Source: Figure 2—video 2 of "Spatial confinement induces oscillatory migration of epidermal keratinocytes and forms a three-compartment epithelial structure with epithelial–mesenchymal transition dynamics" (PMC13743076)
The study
The authors culture human keratinocytes (skin epithelial cells) on membranes with micropores narrower than the cells, and ask whether and how non-cancerous epithelial cells behave at and migrate through such confined spaces.

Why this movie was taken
It is part of the basic live-imaging description of cells on the 3.0 µm-pored membrane, without drug treatment or knockout of the genes studied. The cells are HaCaT keratinocytes (a human line, also carrying Cas9) stably expressing GFP-LifeAct, which labels F-actin (green). They were seeded on a coated membrane insert, and confocal imaging at 37°C began after 6 h of incubation. The focus is set at the level of the micropores, where cells would enter them. The grey background is not described; it is probably transmitted light showing the membrane. Single panel; images 5 min apart; printed clock (hour:minute) from 00:00 to 09:35. Scale bar 20 µm.

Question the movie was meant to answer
At the level of the micropores, where and when does the F-actin signal appear, and how does it change over time at individual pores?

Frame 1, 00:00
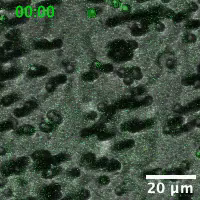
HaCaT keratinocytes are sitting on a perforated membrane, and at this level most of them have not yet put detectable F-actin into the pores. These epithelial cells normally adhere and spread by polymerising actin into protrusions at their edges and bundling it with myosin II into contractile cortex and cables. A 3 µm pore is narrower than the cell body and probably the nucleus, but an actin-driven protrusion or a pressure-driven bleb could enter it. GFP-LifeAct binds F-actin, so signal here reports cytoskeleton that has reached the pore plane; the cell bodies, presumably above, lie out of focus.

The pores are the dark rounded profiles. Many look elongated or merged, probably because channels run obliquely or overlap, so several neighbouring openings may be available to one cell.

After 6 h of incubation, a few compact F-actin spots of about pore size stand out, with a small cluster at the upper edge and isolated ones at the lateral edges, plus fainter flecks in a few central pores. These are probably early cell extensions into pores, though one frame cannot exclude debris. Most pores show only noise-level signal. The movie can now test whether pores fill singly or in groups, and whether the F-actin persists, retracts or recurs.

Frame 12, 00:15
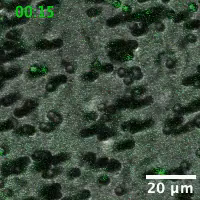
The keratinocytes are putting F-actin into individual pores and losing it again within minutes, out of step from pore to pore. One pore near the upper edge holds a strong LifeAct patch at 00:00 and 00:05, a smaller and perhaps hollow one at 00:10, and none at 00:15. A pore beside the scale bar gains a patch by 00:05, stays bright at 00:10 and is fading by 00:15, and a central pore lights up only at 00:05. The upper-edge pair persists, while a left-hand pore group brightens into two adjacent patches at 00:15.

This turnover at fixed pores makes debris less likely for these spots. Small protrusions or blebs probably enter, assemble an actin cortex and then retract, although actin disassembly or a tip moving past the focal plane would look the same. Focus drift alone should not raise some pores while lowering others. Five-minute sampling may miss shorter cycles.

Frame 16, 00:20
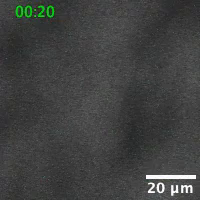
The keratinocytes cannot be followed at the pores at 00:20, so the loss of F-actin signal here should not be read as retraction. The pores themselves disappear along with every LifeAct patch, leaving only broad blurred shading. Cells could withdraw protrusions or disassemble actin within five minutes, but neither would erase holes in a rigid membrane, so the focal plane has almost certainly left the pore level.

The patches present at 00:15, including the upper-edge pair and the two adjacent ones in the left-hand pore group, therefore have an unknown fate over this interval. Their lifetimes have a gap here, and whether they persist must be judged once the pores are visible again. The lapse also calls for some caution about the earlier flicker: the out-of-step changes still favour local actin turnover, but a small focus shift or tilt could have altered pores whose F-actin lay at different depths.

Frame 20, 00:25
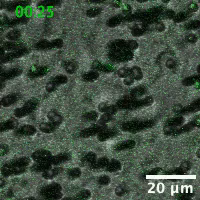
The keratinocytes still have F-actin in a minority of pores now that the pore level is back in view, which confirms that the loss at 00:20 was a focus lapse and not a general retraction. LifeAct signal is again present at the upper-edge pair and as two separate patches within the left-hand pore group. These sites either held their actin through the gap or lost and regained it; the missing time point cannot separate the two.

A central elongated opening contains a streak of F-actin concentrated toward one end, and smaller patches mark pores near the upper corner and the lateral edge. The streak may be a protrusion following an oblique channel, with actin richest at its tip or cortex. Most neighbouring pores, including those beside the scale bar, remain near noise level, so entry still looks local to particular pores. Brightness should not be compared closely with 00:15, because the refocused plane may sit at a slightly different depth.

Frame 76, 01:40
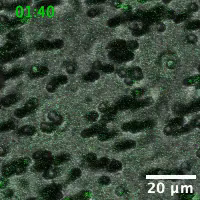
The keratinocytes are loading F-actin into pores in local episodes that start, peak and end within minutes, and some pores are used again. In the merged pore group right of centre, LifeAct is at most faint until 01:10 and forms two strong patches at 01:15. By 01:25 the patch in the neighbouring opening has strengthened. Both are nearly gone at 01:30, yet the first opening refills at 01:35 and is weak again by 01:40. Because nearby pores stay sharp and mostly dark, focus drift is a poor explanation.

One cell may be probing adjacent pores in turn, with actin assembling behind the membrane of each protrusion before it retracts. Separate cells, or protrusions advancing beyond this plane, remain possible.

The lowest opening of the merged lower-left group fires at 01:00–01:05, and a central pore at 01:05–01:15. The left-hand group brightens at 00:50, is dark by 01:00 and regains one patch by 01:35, which suggests renewed entry or actin reassembly in a protrusion that stayed. The central streak is gone, while the upper-edge site has signal repeatedly, so lifetimes differ between pores. An isolated ringed pore has newly gained a compact patch. No steady filling is evident.

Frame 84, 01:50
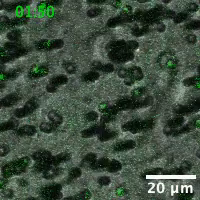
The keratinocytes are putting F-actin into more pores at once, with starts spread over two time points. By 01:45 a central pore has gained a compact LifeAct patch and the patch in the ringed pore has strengthened, while a pore left of the scale bar, already positive at 01:35, brightens again after dimming at 01:40. By 01:50 new signal marks an elongated upper-left opening and pores at both lateral edges. These sites lie tens of micrometres apart, so several cells are probably extending protrusions independently.

In the left-hand group, the patch that returned at 01:35 persists and spreads across much of the opening. This fits continued actin assembly in one protrusion, perhaps as a cortex forms or the protrusion widens, better than a fresh entry every five minutes.

Meanwhile a lower-edge patch, bright through 01:45, weakens, and most pores stay dark. A slight focus change could contribute to the rise, but opposite changes favour local turnover. Whether this is the start of sustained occupancy or overlapping transient episodes is still open.

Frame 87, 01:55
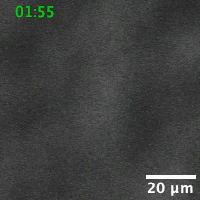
The keratinocytes' activity at the pores is unknown at 01:55, because the membrane has left focus again, as it did at 00:20. The pore outlines vanish together with every LifeAct patch, so this loss says nothing about retraction or actin disassembly.

The gap falls just as more pores had gained F-actin, so it leaves open whether those cells are holding protrusions in place or making overlapping short visits. It also adds some caution about the rise at 01:50: the focal plane may already have begun to shift, exposing actin at a slightly different depth, although the pores were still sharp then and the lower-edge patch was weakening. When the pore level returns, patches in the ringed pore, the central pore and the left-hand group would fit protrusions that persisted, but could not exclude loss and re-entry during the gap.

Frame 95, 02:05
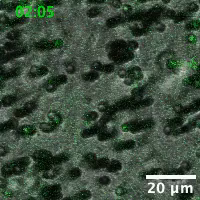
The keratinocytes again have F-actin in a scattered minority of pores, so protrusive activity is present on both sides of a focus gap covering 01:55 and 02:00. The ringed pore is still strongly positive, which fits a protrusion held for at least 15 minutes, though retraction and re-entry could look the same. From it a band of LifeAct reaches over solid membrane toward positive pores near the right edge, perhaps basal actin of the cell serving them. The left-hand group, bright at 01:50, is nearly dark.

The elongated upper-left opening has LifeAct at its opposite end from 01:50, several micrometres away, so this is more likely a shift or a second entry than one patch held in place.

Another elongated opening, just right of centre, has a compact patch at one end while the rest is dark. In an oblique channel, this is probably where the protrusion crosses the focal plane, or an actin-rich tip or cortex. Most other pores remain near noise level, so occupancy has not become general.

Signal between the pores looks hazier than before, so this plane may lie nearer the cells' basal actin, and fainter patches should not be counted as new entries.

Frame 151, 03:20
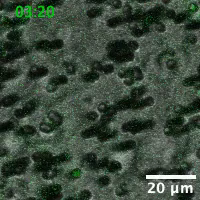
The keratinocytes are still making short, local visits to the pores, and the broader occupancy around 01:50–02:05 did not become sustained filling. The LifeAct patches in the upper-left opening and the elongated one right of centre are gone by 02:15, while the pore outlines stay sharp, so protrusions probably retracted or dismantled their actin, unless they moved beyond this plane.

New sites follow in sequence. The merged lower-left group fills strongly at 02:10–02:15, has largely emptied by 02:25 and fires once more at 02:50. In the central cluster, actin appears in one pore at 02:15–02:20, moves to the opening beside it at 02:25–02:30, fades by 02:40 and returns at 03:00. This fits one cell probing adjacent pores, although separate cells remain possible.

An isolated lower-left pore is used twice: it brightens at 02:40, peaks at 02:45, fades by 02:55, stays dark from 03:00 to 03:15 and holds a compact patch again at 03:20. A dark gap of about 20 minutes favours re-entry, though a lingering protrusion could have reassembled its actin. Most pores remain dark, so past use does not yet predict lasting occupancy.

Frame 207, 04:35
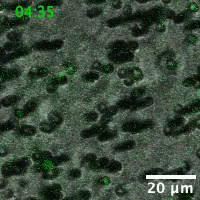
The keratinocytes become markedly more active at the pores: from one to a few strong patches per view around 03:20, the field reaches about ten by 04:00 and stays near that level. Pore outlines stay similar, so gross defocus does not explain the rise. Some sites are also held longer. The merged lower-left group is strongly positive again at 03:55 and keeps LifeAct signal in every view through 04:35 while the signal shifts among its openings and contracts to a compact patch. A pore group at the lower edge is positive from about 03:30 to 04:20, and a right-edge pore from 04:00 to 04:25. This fits lingering protrusions remodelling their actin; rapid replacement by new ones is possible.

Elsewhere visits are brief. Near the centre, one pore is positive at 03:45–03:50, two neighbouring openings at 03:55, the first pore again with one neighbour at 04:00, then only that neighbour until the signal fades by 04:20, resembling sequential probing. The ringed pore fires at about 03:40, 04:00 and 04:20–04:30.

At 04:35, F-actin also extends between two pores left of centre, perhaps as one protrusion contacting both openings. Most pores remain dark.

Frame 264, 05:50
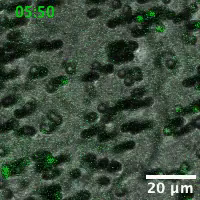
The keratinocytes now show two behaviours side by side: one site is held, while most others get brief visits. The merged lower-left group has carried LifeAct in every view since 03:55, nearly two hours. Its signal thins by 05:00, fires in the lowest opening at 05:05, is strong at 05:30–05:35 and is compact again by 05:50. A cell probably keeps protrusions there while actin repeatedly assembles and disassembles in linked channels, though rapid re-entry remains possible.

In a pore pair above it, actin fills the upper opening at 05:00–05:05, both at 05:10 and mainly the lower at 05:15, then is gone by 05:20, so the whole exchange takes about 20 minutes. The ringed pore empties, regains actin at 05:25–05:35 and empties again.

From 04:40 to 05:00 a thin, straight F-actin process about 10 µm long runs across solid membrane from an actin-positive pore left of centre; it dims and is gone by 05:05. It could be a filopodium, retraction fibre or basal bundle. Near the right edge, hazy LifeAct lies over solid membrane at 04:45–04:55, probably basal actin.

By 05:50, new patches mark the upper-right group and pores toward the right edge, so probing continues without general filling.

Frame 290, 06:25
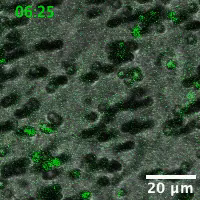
The keratinocytes are cycling F-actin through neighbouring pores within five to ten minutes. In the pore pair above the merged lower-left group, LifeAct fills the upper opening at 05:55–06:00, both more weakly at 06:05, only the lower at 06:10–06:15, both at 06:20 and only the lower at 06:25. An adjacent elongated pore gains a patch by 06:10, dims and is bright again through 06:25. One cell probably keeps a protrusion in the lower opening while extending and retracting another beside it, although two cells sharing the site would look similar.

The merged group's nearly two-hour run breaks up here: it falls close to background at 05:55, is strong at 06:00, falls again at 06:20, then has several strong patches at 06:25. While it is low at 05:55, the elongated opening beside it is bright, so the same cell may have shifted its actin sideways. Repeated bursts of actin assembly, with or without full retraction between them, fit better than one steady protrusion.

By 06:25 the upper-right group, rounded cluster and ringed pore are also positive. Around 06:15–06:30 some 16 to 18 patches are visible at once, the most so far, though most pores remain dark.

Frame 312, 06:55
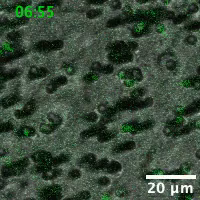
The keratinocytes are shifting F-actin between neighbouring pores at close to the five-minute sampling interval, so the overlap at 06:25 was another transient burst. The strong patches in the merged lower-left group have become diffuse by 06:30, just as two strong ones return to the elongated opening beside it, which had been dark since 06:10. These spread and weaken at 06:35, a compact patch returns at 06:40, and by 06:45 the strongest signal is in a pore just below the merged group. By 06:55 all three sites are nearly empty. One cell probing several channels could produce this sequence, but so could adjacent cells acting independently.

The lower opening of the pair above keeps LifeAct through 06:50, fading until 06:45 and brightening once more before it weakens, which fits a protrusion held while its actin cortex thins and is renewed. Its elongated neighbour empties by 06:30 and regains a patch at 06:55.

The ringed pore is dark by 06:55, whereas the elongated opening right of centre is newly positive. Since pore outlines remain visible throughout, local actin turnover or protrusion movement explains these opposite changes better than focus drift.

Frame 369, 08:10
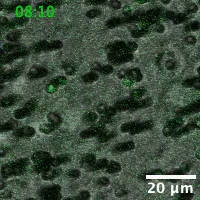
The keratinocytes go through several more rounds of pore entry and then a partial lull, with few pores carrying strong F-actin at 07:55 and 08:10. The merged lower-left group fires strongly at 07:00, 07:15, 07:35 and 08:05, weakening in between. At 07:45 several bright patches run from its edge along the elongated opening beside it, and these fade by 07:55. The pair's lower opening is strongly positive from 07:20 to 07:30, empty by 07:45 and positive again at 08:00–08:05, while the ringed pore lights up at 07:00–07:10, 07:20–07:25 and 07:45. This fits repeated protrusion or actin assembly at favoured sites, probably where a cell body lies above.

The rounded cluster right of centre differs. It has carried signal, at times weak, in every view since about 06:10, two hours by now and mostly in its lower opening, so a protrusion may linger there, although re-entry between views is possible.

At 08:10 two patches appear in an elongated opening left of centre that was dark at 08:05, so probing has not stopped. Pore outlines remain visible, making gross defocus an unlikely cause of the lull, but a small depth change could contribute.

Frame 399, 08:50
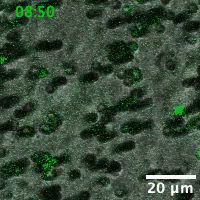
The keratinocytes have resumed vigorous probing, so the lull at 08:10 was brief. In the merged lower-left group, LifeAct returns by 08:15 and stays detectable in every view through 08:50, while its strongest patches shift among openings. The group's lowest opening fires separately: it is strongly positive at 08:20, near-empty at 08:30, filled again at 08:35 and much weaker by 08:40, so its second burst lasted under ten minutes. An isolated pore nearby lights up at 08:30 and another, farther along, at 08:35. One cell probably keeps actin over this site while briefly pushing protrusions into side channels, although several cells could share it.

The pair above shifts F-actin from its lower opening at 08:15 to mainly its upper one by 08:30–08:40; both are positive at 08:45 before they fade. The rounded cluster right of centre keeps redistributing signal, supporting a lingering, remodelling protrusion, and is weaker by 08:50.

The new patches left of centre are gone by 08:20. At 08:50 a compact, intense patch newly fills one end of an elongated right-hand opening, perhaps an actin-rich protrusion just entering. Most pores remain weak or dark.

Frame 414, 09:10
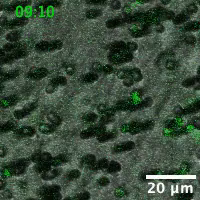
The keratinocytes keep redistributing F-actin, and near the right edge some of it now lies outside the pores. The intense patch at the end of the right-hand opening is replaced by 08:55 by a broad, hazy LifeAct sheet extending over solid membrane through 09:00, with diffuse signal also in the pore group below. The sheet has largely gone by 09:05; by 09:10 compact patches occupy that pore group, and new haze lies at the edge beside it. A cell's basal lamella may have spread and shifted while protrusions entered nearby pores, though local tilt could bring basal actin into view. The 08:50 patch was therefore not clearly the start of a sustained entry.

A pore atop the elongated opening right of centre is slower: it gains signal by 08:55 and strengthens through 09:10, consistent with a growing or increasingly actin-rich protrusion. The rounded cluster above it has meanwhile gone dark at 09:00–09:10, ending a run of over two and a half hours. The merged lower-left group breaks into smaller patches, turns diffuse and is nearly empty by 09:10, ending a run of about 50 minutes. Long occupancy was temporary at both sites.

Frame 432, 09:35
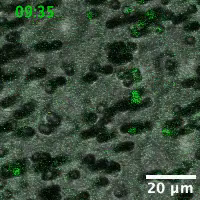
The keratinocytes end the recording still probing pores, with one protrusion held while its neighbours turn over. The pore atop the elongated opening right of centre has LifeAct in every view from 08:55 to 09:35, strong from about 09:00 and with little fluctuation. A protrusion has probably stayed in it with continuously renewed cortical actin, though this plane cannot show whether it advances.

Elsewhere visits are short. Two central patches appear at 09:15 and are gone by 09:20. An opening near the lower-left edge fires strongly at 09:20, empties by 09:25 and refires by 09:35, while the ringed pore is positive only from 09:15 to 09:25. The rounded cluster regains actin at 09:20. In the upper-right group, F-actin builds from 09:20 and reaches several openings by 09:35, perhaps one cell extending several protrusions.

Near the right edge, the broad signal outside the pores peaks at 09:15 and fades by 09:35, fitting repeated lamella spreading or basal actin entering focus. Over nine hours, pores show recurrent, asynchronous occupancy that becomes roughly three times as frequent, yet without general filling; passage through the membrane cannot be judged.

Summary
HaCaT keratinocytes put F-actin into 3 µm pores in brief, local, asynchronous episodes that become about three times as frequent. Cells probably push protrusions into openings, assemble actin beneath the protruding membrane, then retract or dismantle it. Counted at one fixed threshold, about three to five strong LifeAct patches are visible per view before 04:00, nine to ten from 04:00 to 06:00, and 11 to 14 afterwards, with peaks of 18 at 06:25 and 21 at 09:00 and dips at 07:55 and 08:10. The early widening at 01:50–02:05 was transient. The merged lower-left group held signal in every view from 03:55 to 05:50, then fired in bursts. A rounded cluster right of centre was positive, at times weakly, from 06:10 to 08:50, and the pore below it from 08:55 to 09:35. At any moment most pores were weak or dark. Cell bodies and the far side of the membrane are not visible here, so cell identity and passage are unknown; in a companion movie focused on the exit side, LifeAct spreads into broad, cell-like areas over the same hours.

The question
F-actin appears as compact patches within individual pores, often at one end of a merged opening, from the first frame to the last. Most strong patches are seen in only one or two consecutive views, so they last less than about 15 minutes; a few sites stay positive for 40 minutes or longer, and most sites are reused. The movie answers where and when fairly clearly, but five-minute sampling misses faster turnover: in the one-minute companion movie, patches come and go within a few minutes. The lapses at 00:20 and 01:55–02:00 are focus losses, not retraction. Why signal disappears is answered only partly, because retraction, actin disassembly and movement beyond the focal plane look alike. The later rise could reflect more protrusions, more or brighter cells, or a slow depth change, although pore contrast changed little. Entry before imaging began was missed.

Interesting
1. Neighbouring pores often exchange F-actin, as in the pair above the lower-left group (05:00–05:15 and 05:55–06:25). One cell's protrusions may compete for actin or pressure. The exchange is fairly certain; the mechanism is a guess. Mosaic membrane labelling with z-stacks would show whether one cell serves both pores, and photoactivated Rac or RhoA could test competition.

2. Lifetimes differ widely: one burst at 08:35 lasted under ten minutes, while the pore right of centre stayed positive for at least 40. In other cells a bleb expands in 10–30 s and retracts over 1–2 min (PMC4632591), so the held sites are unlikely to be single blebs of that kind. Some protrusions may become anchored or advance. Faster volumetric imaging with membrane and adhesion markers could relate lifetime to depth and anchorage.

3. Near the right edge, LifeAct spread over solid membrane at 04:45–04:55, 08:55–09:00 and around 09:15, and compact patches filled nearby pores by 09:10. Cells might switch between spreading and probing, but the pores below already held diffuse signal during the 08:55 sheet, so the order is not clean. Confidence is low, because tilt could bring basal actin into view. Z-stacks with a membrane reference, repeated over many cells, would test it.

